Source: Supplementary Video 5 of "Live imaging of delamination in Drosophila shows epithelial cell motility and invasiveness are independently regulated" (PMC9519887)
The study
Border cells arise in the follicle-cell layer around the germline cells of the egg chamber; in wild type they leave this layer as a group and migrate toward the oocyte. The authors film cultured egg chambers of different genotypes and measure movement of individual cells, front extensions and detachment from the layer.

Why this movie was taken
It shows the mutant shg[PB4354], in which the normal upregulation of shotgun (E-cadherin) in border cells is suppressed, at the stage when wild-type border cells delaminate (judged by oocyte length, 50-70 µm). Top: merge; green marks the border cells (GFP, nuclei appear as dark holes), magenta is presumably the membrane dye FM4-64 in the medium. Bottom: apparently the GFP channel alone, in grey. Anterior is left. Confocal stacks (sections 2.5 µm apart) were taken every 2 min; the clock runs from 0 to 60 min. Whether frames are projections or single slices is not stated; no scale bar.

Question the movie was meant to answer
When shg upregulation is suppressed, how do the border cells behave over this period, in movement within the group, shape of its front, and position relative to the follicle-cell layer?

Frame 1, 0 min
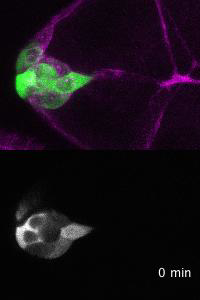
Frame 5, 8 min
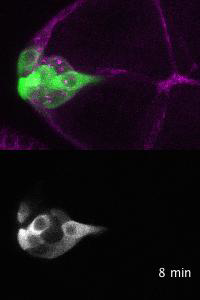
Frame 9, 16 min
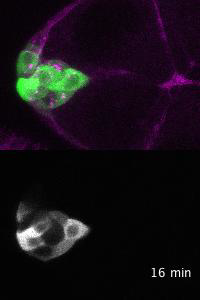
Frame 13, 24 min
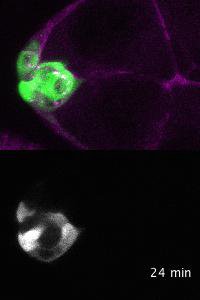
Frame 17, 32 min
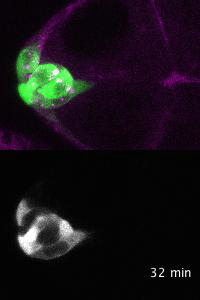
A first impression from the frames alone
The front protrudes, collapses and protrudes again three times in almost the same direction, possibly as an oscillation. Seen: extensions are long near 8 min, 28-34 min and 54-60 min. Between them the front is blunt or rounded at about 22 min and 42-48 min. Each extension points posteriorly from nearly the same part of the group, although the second seems to belong to a different, dimmer cell. Established: guidance signalling through PVR and EGFR activates Rac, and E-cadherin tension helps stabilise the front. Inference: without the E-cadherin rise, the group may behave as an excitable protrusion-contraction system that resets almost fully, with direction held by tissue geometry or guidance cues and not by the leader cell. Three events cannot establish a period.

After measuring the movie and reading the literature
Front of mutant cell group repeatedly extends, retracts
In one filmed egg chamber of this fly mutant, the group of cells that should invade pushes out a front extension three times in an hour and pulls it back almost fully twice, each time pointing nearly the same way, which fits the short-lived extensions the source paper already measured and is no evidence for a regular rhythm.

First, what could not be tested: only one shg[PB4354] egg chamber is published as a movie, it holds one complete cycle, no Z data or Rac or myosin signal is available, and the cells cannot be traced through each change. Period, cause and mechanism therefore remain open.

What is seen is clear. Border cells that cannot raise E-cadherin stay at the follicle layer, but their front keeps moving. In this chamber there are three extensions, and the front rounds up nearly completely in both gaps between them. The tip is farthest out near 8, 30 and 54-60 min and back at 22 and 44 min, an excursion of 26 pixels, against a threshold spread of 1-5 pixels and drift of at most 2.3. The three extensions point within about 15-20 degrees of each other. The second is dimmer and appears behind and below the first leader as that cell rounds up, so a change of leader is probable in one of the two transitions; the other is undecided. The upper panel is a Z projection by the paper's legend, which makes loss of focus an unlikely reason for the rounding.

Several results limit this. The length measure has a floor of 1-6 pixels: slbo clusters, which have no visible extension, score as flat in 29% of frames, much like shg at 23%. The flat fraction is thus no basis for comparing genotypes; the large tip excursion is. The third event dips to 4 pixels at 56 min, so the trace is not smooth. Two 22-minute spacings come from the same cycle and give no period.

The controls, one movie each, speak against a special role for E-cadherin. The guidance-deficient cluster extends from 12 to 28 min and collapses by 32 min, with normal shg. Wild type retracts in part near 20-24 min, and a dimmer cell later takes over its front. The measured fall in wild type after 60 min is a threshold failure and I do not count it. With E-cadherin restored in slbo, length also fluctuates.

The source paper reports most of this: extensions extend and retract, leaders are replaced, and shg extensions are shorter and last about 16 rather than 26 of 30 min. Fig. S4A plots fluctuating length in delaminating examples. Left over are the shg time course with its two resets and the kept direction; Fig. 3C samples 0, 14 and 28 min and misses the reset.

My reading (about 80%) is irregular, short-lived extension with occasional leader change. That weak grip on nurse cells shortens it is inference. Whether E-cadherin lets successive leaders overlap is a small open question.

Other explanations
1) True oscillator/excitable protrusion-contraction system (about 7%): for, 22-min peak and trough spacings; against, only one complete cycle, dips inside events 1 and 3 (16 and 56 min), a probable leader change, no Rac or myosin data; a period test could not be run. 2) Extension persists along Z or out of plane in the rounded phases (about 5%): against, the upper panel is a Z stack per the Fig. 3 legend and sections covered the cluster (Methods); caveat, an extension along Z would be foreshortened and the Z data are not available. 3) Drift, focus, display artefact (about 1%): drift at most 2.3 px, brightening monotonic. 4) Reset specific to loss of the E-cadherin rise: count speaks against (1 of 1 guidance-deficient movie resets). 5) Direction from guidance receptors alone: not separable from geometry; Video 7 later has several spikes at other angles, one movie. 6) Event 2 dimmer because thin or out of focus, not another cell: not excluded.

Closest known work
Nearest, opened: PMC9519887 (source): same egg chamber and behaviour, given as reduced length and duration, with fluctuating length plotted in Fig. S4A for delaminating examples; left as new are only the shg time course, 2 near-complete resets and the retained direction. PMC6718686 (Misshapen; opened, passages): control cluster fronts 'protrude with brief moments of contraction', with curvature lifetimes; migrating clusters, no E-cadherin reduction. PMC5382290 (3D analysis; opened, passages): protrusions drive running mode, cells exchange position; no E-cadherin loss. PMC9556596 (opened; no match for lifetime, retract, oscillat). PMC3396602 (opened; only a reference list match). PMC8942371 (search abstract only): Rac1/RhoA protrusion-retraction cycles in other cells. Cai et al. 2014 on E-cadherin in border cells: attempt to open failed, so an earlier report there cannot be ruled out.

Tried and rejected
Extension measure taking any front-side component: rejected for controls, it picked up attached follicle cells and gave 7-34 px in slbo, which has no extension. Front-corridor version: floor 1-6 px in slbo; flat fraction (<=2 px) 23% shg, 32% guidance-deficient, 29% slbo, 7% wild type, rejected as a discriminator since slbo scores like shg. Wild-type tip values after about 60 min (down to 82 px at 76 min) rejected as a retraction: the dim new leader lies below threshold, while by eye the tip stays far out. Dome-inhibited + E-cad was judged by eye only. slbo + E-cad tip range is 18 px, length falling 20 to 11 px at 38-40 min and 26 to 11 at 56-58 min, so fluctuation is not unique to shg. No period test: one complete cycle. Third leader could not be identified.

